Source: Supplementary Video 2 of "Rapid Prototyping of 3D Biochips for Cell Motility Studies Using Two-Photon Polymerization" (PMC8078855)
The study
The authors build glass and polymer microfluidic chips in which a culture reservoir and a collecting reservoir are joined by a row of laser-written SU-8 constrictions, and test one design with NG108-15 cells, a mouse neuroblastoma x rat glioma hybrid line (cell body about 15 µm across in suspension).

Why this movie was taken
It is the proof-of-concept test of the chip under strong confinement, and is a closer view cropped from Supplementary Video 1. Unlabelled cells, phase contrast, 10x objective, 37°C and 5% CO2, on an uncoated chip with no chemoattractant. The design used is a funnel followed by a straight tunnel about 40 µm long; the constriction width here is 5 µm. The walls are rigid polymer. The frames do not label which side is the culture reservoir. Single panel, one frame every 5 min, printed clock 00:00 to 15:25 h. Scale bar 50 µm.

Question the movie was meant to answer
How do these cells behave at constrictions narrower than themselves, and do whole cell bodies, only protrusions, or neither pass through?

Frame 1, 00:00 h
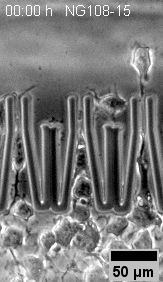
NG108-15 cells, neuron-like hybrids that crawl with actin-rich protrusions and can extend neurites, are meeting rigid gaps about a third of their suspended diameter. A thin process needs little room, but a whole body must deform its cytoplasm and then its nucleus, usually the stiffest and bulkiest part. In other confined cells, actomyosin contraction and front-end traction drive that squeeze. With an uncoated chip and no chemoattractant, any entry here must come from spontaneous motility, crowding or contact guidance by the walls. The test is whether bodies follow their protrusions through.

The population is strongly asymmetric: cells are packed at the wide funnel mouths, so that side is probably the culture reservoir, while the far side is nearly empty. Cells already occupy all three funnels. In the middle one they queue in single file, still rounded at the mouth but narrower deeper in; in the outer two, cells are drawn out along the axis with dark, slender extensions. A fine process lies at the left exit. Two bodies already lie beyond the tunnels: one spread between neighbouring exits, resting a process on the rim of the middle exit, the other tethered by a thin process reaching back to the right tunnel. They may have crossed before filming, but this frame cannot show that.

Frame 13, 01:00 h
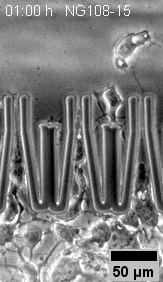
Confined cells probe and withdraw rather than committing: no body passes through a tunnel this hour. The middle leader probes deepest. Its bright vesicle climbs about 12 µm by 00:45, to within about 6 µm of the straight tunnel, and its fine front reaches roughly 10 µm inside, but its body stays in the taper and the advance stalls. Behind it, the rounded follower slips back toward the mouth and thin, winding cells replace it. In the left funnel, the rounded cell at the mouth appears to climb inward by tens of µm until it crowds behind the cell ahead, while the fine process at that exit disappears. The right-hand cell retreats, its slender front withdrawing about 30 µm from the tunnel entrance. Entry is therefore reversible; weak front adhesion or nuclear resistance could explain this, but neither is visible.

Beyond the tunnels, the tethered cell briefly rounds with a lumpy, perhaps blebbing, surface, then polarizes into a crescent and moves away. Its link to the right exit thins to a thread, like a stretched tail or retraction fibre. Its neighbour contracts, then elongates into the open reservoir, still anchored to the polymer by fine processes. Motility is intact; the narrow passage appears limiting.

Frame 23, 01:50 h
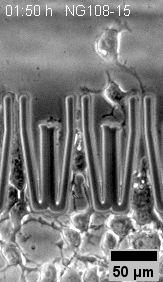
Cell bodies still do not pass the tunnels, but they now pack the funnels more tightly. In the right funnel, the granular cell draws its broad body out of the crowd and moulds it to the tapering walls, its bright vesicles moving inward by roughly 10-15 µm. Its front remains well short of the tunnel, so it reverses the earlier retreat only partly. The middle leader keeps a thin front near the tunnel entrance while its body slips back and becomes more compact, and a flatter follower fills the space behind. The left leader hardly moves. Protrusion without body advance fits resistance from the cell body or nucleus, though weak traction could also explain it.

In the open reservoir, the far cell extends a branched process, retracts it and shifts the opposite way. Its link to the right exit thickens, so my earlier reading of a thinning tail needs revising: it may be a neurite-like process. After about 01:35, its neighbour sends new processes toward adjacent wall tips, probably exploring for adhesion.

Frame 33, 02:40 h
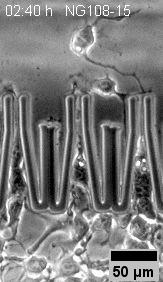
The right-hand cell now brings its whole body closer to a tunnel than before, yet no cell body passes. Its vesicles move inward by about 23 µm, and a tapering front stops about 6 µm short of the tunnel. The granular body follows and narrows, so front and body advance together, probably through wall traction plus rear contraction. A boundary behind it suggests that the "broad body" I described was two cells, with a follower at the mouth. By contrast, the middle leader's vesicle-rich region slips back roughly 15 µm while a thin process stays ahead of it in the taper; the left leader's body also settles back slightly. Entry remains reversible.

A small granular patch appears at the left exit from about 02:10 and slowly enlarges, with no neighbouring body moving into it, so it may be a protrusion fed through the left tunnel. Ragged processes at the middle exit may instead belong to the neighbouring cell.

The far cell becomes bipolar: it extends a new process of about 50 µm while its body shifts away and its link to the right exit lengthens to roughly 75 µm, supporting a neurite-like process under tension. Its neighbour rounds up, keeping a thin tether along the wall.

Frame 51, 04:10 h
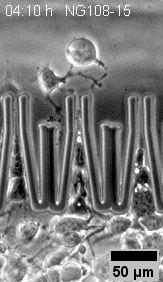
The middle leader, which had been slipping back, repeats its earlier deep probe: from about 02:50 to 03:40 its vesicles climb nearly 30 µm to the tunnel entrance, with a fine front about 10 µm inside. It gets no deeper than in the first hour and stalls there; its darker body follows in narrowed form but stops short, so the nucleus may still be outside. The right-hand cell first gains a further 13 µm or so, its front touching the tunnel entrance by 03:40, then pulls the front back about 20 µm.

The left funnel behaves differently. A follower packs in behind the leader, and from about 02:45 granules in the tunnel drift toward the exit at some 25-40 µm per hour while the patch there keeps enlarging. The leader is therefore probably passing cytoplasm through the tunnel, although no whole body has emerged.

The neighbour crosses the middle exit and travels about 60 µm in 90 min, trailing a branched process, so free motility far outpaces tunnel entry. The ragged process at that exit was therefore probably its leading edge rather than an emerging tip.

The far cell keeps both long processes until 03:55, then within 15 min retracts them into a smooth sphere with a stub, losing its tether to the right exit. This suggests pre-mitotic rounding, although detachment with contractile recoil would look similar.

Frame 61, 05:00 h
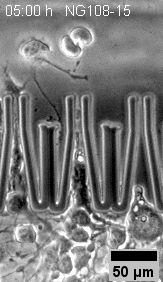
The far cell divides, confirming that its rounding was pre-mitotic. A bar resembling a metaphase plate crosses the sphere at 04:15-04:20, a notch opens on one side by 04:35, a deep, ragged furrow cuts it at 04:50, and two daughters lie side by side by 05:00. The one-sided furrow fits actomyosin ring constriction, perhaps biased by uneven attachment. Cells beyond the constrictions can therefore proliferate, so later counts there will overstate crossings.

No whole body is seen passing. The right-hand cell keeps a slender front in the funnel until 04:50 while its vesicles drift backward, then recoils about 35 µm within 10 min and rounds up at the mouth. Fast collapse after slow drift suggests that front adhesions let go under contractile tension. Its vesicles and granular body now share one outline, so the "follower" I proposed was probably the same cell. The middle leader's vesicles slip back about 20 µm.

At the left exit, the dark, branched protrusion enlarges and grips both wall tips. Granules in that tunnel still drift outward and the leader's granules climb the taper, so it is most likely fed by the cell in the left funnel. The neighbour crawls farther away on stretched trailing processes.

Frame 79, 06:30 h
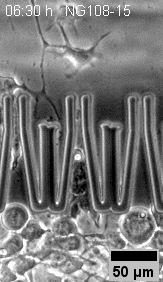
A cell body has most likely emerged from the left tunnel. Between 05:10 and 05:50 the protrusion at the left exit swells in place into a raised granular body, then moves sideways; meanwhile bright, granular material streaks through the tunnel and the dark leader in the taper shrinks toward its entrance. In the wider recording the only adjacent cell stays on the polymer partition throughout, so it is not the source. Dark material still occupies the neck at 06:30, so either one of two packed cells has passed or a single long cell is passing in stages; the nucleus is unlabelled.

Mitosis also pulls cells out of the confinement queue, as when cells between micropillars escape to divide (PMC4696517). The right-hand cell rounds to about 35 µm at the funnel mouth and shows a bar resembling a metaphase plate from about 05:30 to 06:05. Its recoil was therefore probably pre-mitotic rounding, not the failed adhesion I proposed; no furrow has formed by 06:30. In the left funnel, the follower draws its body back to the mouth, stretching a dark strand that parts soon after 06:00; it then rounds, with a possible plate from 06:20.

The middle leader's vesicles climb about 12 µm, then mostly slip back. The daughters respread and branch within about an hour, so they regain adhesion quickly after division.

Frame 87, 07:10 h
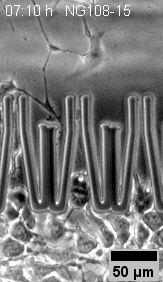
Mitosis probably clears the queue only briefly. The right-hand sphere gives way between 06:30 and 06:35 to smaller bodies, supporting division after its plate, though no furrow was captured. The vesicle-bearing body, probably a daughter, then re-enters the funnel: its vesicles advance about 25 µm by 07:10 behind slender new processes. The left sphere shifts about 15 µm into its funnel by 07:05, then breaks into smaller adherent cells by 07:10, again most simply explained by division.

The middle leader retreats steadily, its vesicles slipping roughly 25 µm toward the mouth as its body shortens into an oval. A dark crossband could be a metaphase plate in a cell prevented from rounding fully, but folds or organelles could look similar.

Granular material still fills the left tunnel up to the body at its exit, so a cell process probably spans it; continuity is unproven. A long process from that exit straightens along the wall tips, apparently under tension. No body is seen passing a tunnel.

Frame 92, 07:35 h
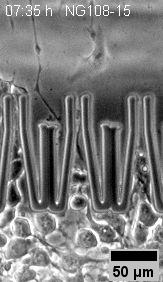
The middle leader divides inside its funnel, so the crossband was most likely condensed chromosomes and its steady retreat part of mitotic rounding. Two dark bars, perhaps already separating chromatids, give way to a furrow by 07:25 and two bodies by 07:30. At 07:35 the daughters lie one behind the other along the funnel axis, with material still between them. The walls probably oriented the spindle by elongating the cell, as in other confined cells. A thin dark strand still points toward the tunnel.

Release from mitosis is followed by renewed entry in the other funnels. On the left, the rounded leading body elongates and climbs roughly 30 µm, with a second in file. On the right, vesicles advance another 20-25 µm behind a narrowing front that remains short of the tunnel. No body passes.

Beyond the exits, the branched process loses its link to a nearby cell by 07:25. It straightens and its lower junction shifts about 20 µm, showing that the network is under tension.

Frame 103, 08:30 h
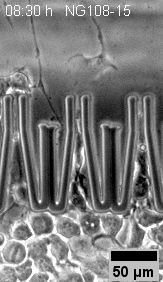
Thin fronts enter two tunnels, and in the left one a body follows. In the left funnel, the daughter that climbed behind the old leader tapers into the neck: from 07:45 to 08:30 its dark body thins away and its rear edge rises nearly 40 µm, close to the tunnel entrance. At the same time the granular cell mass beyond the left exit grows by about two-fifths, with new material bulging out at the opening, while the neighbour on the partition stays rounded. This suggests that a second body, or the rest of the first, is being drawn through. A second follower remains near the mouth.

The right-hand leader sends a fine front into its tunnel at about 08:00, and the tip lies some 15 µm inside by 08:30. Its remaining bright vesicle advances about 24 µm, mostly before 07:55, then slows as the taper narrows. Front progress without matching body progress fits growing resistance from the cell body or nucleus. A rounded follower compacts behind it; pushing is possible.

The daughters born in the middle funnel elongate by 07:45, joined by a narrow junction, perhaps a midbody remnant. By 08:30 both are flattened and overlapping, with a fine front just inside the tunnel, so adhesion recovers first at thin protrusions. Farther out, a cell thins into a branched, growth-cone-like end. In the crowd, another cell rounds and shows a probable metaphase plate.

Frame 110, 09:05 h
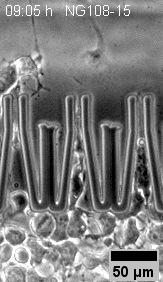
The right leader has now pushed a process through its whole tunnel while its body stays behind. The tip that entered at about 08:00 reaches the exit at about 09:05, roughly 35 µm in an hour, and ragged tips appear there. Its vesicle gains only about 5 µm, while its rear draws in about 10 µm and a waist opens behind it, so pushing by the follower is unlikely to drive this advance. The middle pair's thin front also goes deeper, from the entrance to more than halfway through its tunnel.

At the left tunnel, the rear edge of the entering body reaches the entrance by 08:40 and a bright remnant lingers there. By 09:05 two bodies can be told apart beyond that exit, which supports at least one whole-body passage. The follower settles toward the mouth.

Division continues in the crowd. The cell beneath the partition between the left and middle funnels rounds by 08:50, and a bar sharpens inside it by 09:05, consistent with a metaphase plate. The earlier plate-bearing cell gives way to two small rounded bodies by 09:00.

Beyond the exits, the process anchored to the partition releases after 08:50 and recoils about 75 µm in 15 min, ending in a bulb, as expected when adhesion fails under tension. The growth-cone-like end briefly spreads a veil about 45 µm wide at 08:55, then withdraws it: probably fast actin protrusion without lasting adhesion.

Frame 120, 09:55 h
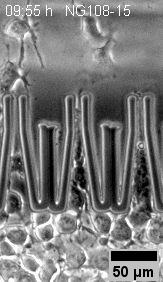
Protrusions now reach both the middle and right exits, while a body in the left funnel slides back. From about 09:20 granular material withdraws from the left tunnel entrance and collects into a dark body that slips some 25 µm down the taper by 09:55, leaving the tunnel looking empty. A cell that had pushed into the tunnel has probably failed to clear it, so entry can reverse even at that depth. Beyond the exit the group separates: one cell crawls about 35-40 µm into the open reservoir, mostly after 09:20, drawing out a strand to the cell left behind. Both remain outside, so the retreating body is not either of them.

In the middle funnel, a granular cell from the mouth climbs about 20 µm behind the daughters, filling the space by 09:30. The thin front in that tunnel reaches the exit by about 09:40, but no body follows. In the right funnel, the ragged tips persist at the exit; the gap behind the leader closes while its vesicle slips back 3-4 µm net, so crowding does not force passage.

The plate-bearing cell gives way to two small bodies between 09:30 and 09:45, supporting division. Farther out, the growth-cone-like end respreads, then shrinks as a body slides in behind it. This is probably its own soma following the leading process, though a second cell is possible.

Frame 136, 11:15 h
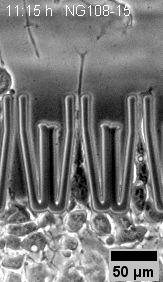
A middle-funnel cell has sent a neurite-like process through the whole 40 µm tunnel while its body stays behind, the clearest separation of protrusion from body so far. A small tip is already at the exit by 10:00; ragged tips show beyond it at 10:10, and by 10:20 the process there meets a branch from the far cell. The two form one strand through 10:50, then part after 11:00. The tunnel-side process stays extended about 45 µm past the exit with a forked, growth-cone-like tip, so it is probably not merely the far cell's tether, though a remnant left on detachment is possible. A slender actin- and microtubule-based process needs far less deformation than the nucleus, so it can run well ahead of the body.

Elsewhere, entry reverses. The left-funnel cells retreat to the mouth, emptying the taper. The right leader keeps ragged tips at its exit, but its vesicle slips back about 15 µm and bright gaps open along the wall, so its body is pulling away from a front that still holds, probably as its wall attachment weakens. Beyond the left exit, the remaining cell withdraws its processes and rounds, possibly before mitosis.

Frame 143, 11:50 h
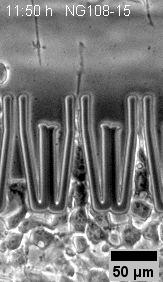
The middle process behaves as a living neurite-like extension. It reaches about 55 µm beyond the exit at 11:25, shortens to about 30 µm with a thick, ragged tip by 11:30, then regrows to about 55 µm by 11:50. Collapse within 5 min and slower regrowth fit growth-cone adhesion failing and actin- and microtubule-based extension resuming from a base in the tunnel, so the detached-remnant alternative now looks unlikely. Its parent body has not followed: granular bodies stay in the funnel, a boundary opens between two of them, and another cell closes up behind.

In the right funnel, the leader loses its hold on the exit: the ragged tips disappear by about 11:45 as its process withdraws into the tunnel, and its vesicle slips back about 8 µm. Its follower rounds and backs out to the mouth, so the leader is not being pushed. The left funnel is reoccupied: a thin process gives way after 11:30 to a broad front spanning the walls, about 25 µm inside by 11:45, probably a lamella using both walls.

Beyond the left exit, the rounded cell divides. In the wider recording it carries a bar like a metaphase plate at 11:10-11:20 and is two cells by 11:50; here its surface turns lumpy at 11:45 before it leaves the edge of the view. Cells beyond the tunnels therefore keep proliferating.

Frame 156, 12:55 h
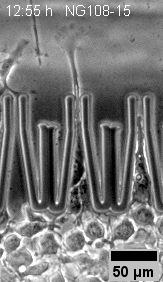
The middle process grows stouter as well as longer, so its parent cell is probably feeding cytoplasm and membrane through the tunnel without its body following. Its tip forks and bends by 12:20. A swelling sits at the exit at 12:35, lies about 20 µm farther out at 12:45, and by 12:55 the shaft is thicker and straight, ending in a broad fan 60-75 µm out. This resembles the growth-cone-like actin waves that travel along other neurites and widen their shafts (PMC4805541), though merging side protrusions could look similar. Granular bodies remain in the funnel.

The right leader continues to retreat on both fronts: its vesicle slips back about 12 µm, and the process that had spanned its tunnel shortens until the tip lies only about 15 µm inside the entrance by 12:55. Spanning the tunnel did not by itself pull this body through. In the left funnel, the broad lamella rises slightly until 12:00, then withdraws, emptying the taper by 12:35; spanning both walls did not secure lasting traction.

Beyond the left exit, one of the new daughters respreads after 12:20, elongates and anchors to the wall tips.

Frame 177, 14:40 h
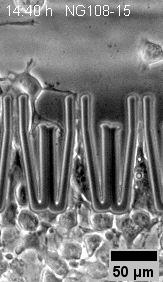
A whole cell body almost certainly crosses the middle tunnel, stage by stage: the process base thickens at the exit at 13:05, dark granular material fills the tunnel at 13:10, a small knob grows at 13:15-13:20, and by 13:25 a granular body over 20 µm wide sits there on the base of the long process. No other cell is near enough to be its source. After hours of slow probing, the body emerges within about 20 min, as if a resistance gives way. The process was therefore probably a leading process; front traction plus rear contraction could pull the body through, though the unlabelled nucleus cannot be followed.

The crossed cell stays motile: it travels about 50 µm sideways by 14:40, extending new branches while a trailing process holds the exit wall.

Another middle-funnel cell reaches the narrow neck by 14:05, then slips back. The right leader's body stays still, and its process remains only about 5-10 µm inside the tunnel. In the left funnel, a new cell climbs from the mouth after 13:25, narrows in the neck, and sends its front into the tunnel at about 14:30, with its rear edge rising behind.

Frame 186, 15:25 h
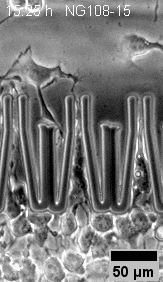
The crossed cell shows no lasting loss of motility: about two hours after its passage, it spreads into a broad, branched shape. Its body shifts roughly 10 µm outward and back toward the middle exit, mostly after 14:55. The trailing process, bowed at 14:40, straightens and comes to rest across the partition, so the cell is probably pulling against that anchor. Another process still grips the wall at the exit, and a thin new tip extends after 15:20.

In the left funnel, the climbing cell is drawn into the tunnel: its front nears the exit by about 14:55, its body thins away from the neck, and its rear edge rises about 20 µm to the tunnel entrance by 15:20. Most of it must then lie in the tunnel or beyond, but other cells crowd that exit and hide any emerging body. The middle-funnel cell elongates again, its dark granular front climbing about 20 µm to roughly the tunnel entrance, mainly after 15:00. The right leader's vesicle hardly moves, but its body narrows and its rear draws in.

Over 15 h, these cells repeatedly probe the 5 µm gaps. One body clearly passes the middle tunnel, at least one most likely passes the left, and none passes the right. Successful passage probably requires sustained front traction to overcome resistance from the cell body and nucleus.

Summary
NG108-15 cells enter rigid funnels spontaneously. Thin protrusions explore ahead, while the body must deform to follow, probably through front traction and actomyosin contraction against resistance from cytoplasm and nucleus. Most attempts reversed. The middle leader reached its tunnel entrance twice (00:45-01:00, 03:40-04:10) and slipped back. Division repeatedly interrupted entry: the right-hand cell rounded at about 05:00 and was replaced by smaller bodies by 06:35, and the middle leader divided inside its funnel by 07:30. Daughters soon resumed climbing.

In the left tunnel, granules drifted outward from about 02:45 and a body swelled at the exit at 05:10-05:50. Another body tapered into the tunnel at 07:45-08:40, two bodies lay beyond the exit by 09:05, and material in the entrance then slid back from 09:20. In the right tunnel, a process crossed at 08:00-09:05, held the exit until about 11:45, and withdrew. In the middle tunnel, a process reached the exit by about 09:40, collapsed and regrew at 11:25-11:50, and was stout with a fan-like tip by 12:55; a body emerged on it at 13:05-13:25 and then crawled about 50 µm. Cells already beyond the tunnels moved freely, and one divided at 04:35-05:00.

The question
Both protrusions and whole bodies pass 5 µm gaps, but protrusions pass more readily. Processes traversed all three tunnels. A body almost certainly passed the middle one, seen emerging over about 20 min. At least one, perhaps two, most likely passed the left: a body grew in place at its exit while material streamed outward, and the wider recording shows the adjacent cell staying put. A further left-funnel cell was mostly inside or beyond the tunnel by 15:20. No body passed the right tunnel although its process spanned it for over two hours. No label traces the nucleus, cells across at 00:00 have unknown origins, and three tunnels cannot give a reliable rate.

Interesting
Mitosis may reset entry. The right-hand cell recoiled before division, and the middle cell divided along its funnel axis (07:10-07:35). Division interrupting entry is fairly certain, and cells between micropillars also leave to divide and then return (PMC4696517). Walls orienting the spindle is a guess from one case, though elongated cells in narrow channels and matrix divide along their long axis (PMC4872764). Test with labelled chromatin and spindles in differently tapered funnels, and compare entry after delaying mitosis.

Spanning the tunnel is not enough. The middle process thickened, with a swelling seen farther out at 12:45 than at 12:35, before the body emerged; the right process stayed slender at its exit and its body retreated from 09:30. Transport of cytoplasm and growing traction beyond the exit may decide the outcome; confidence is moderate to low, from two cases. Image labelled actin, microtubules and nucleus, then cut the process or inhibit myosin II.

Adhesion may limit passage as much as stiffness. A wall-anchored process recoiled about 75 µm at 08:50-09:05, the right process let go of its exit at about 11:45, and the left funnel's broad lamella withdrew by 12:35. Tension is likely; adhesion as the limit is speculative. Compare laminin-coated with uncoated chips, and separately soften nuclei by lowering lamin A/C.

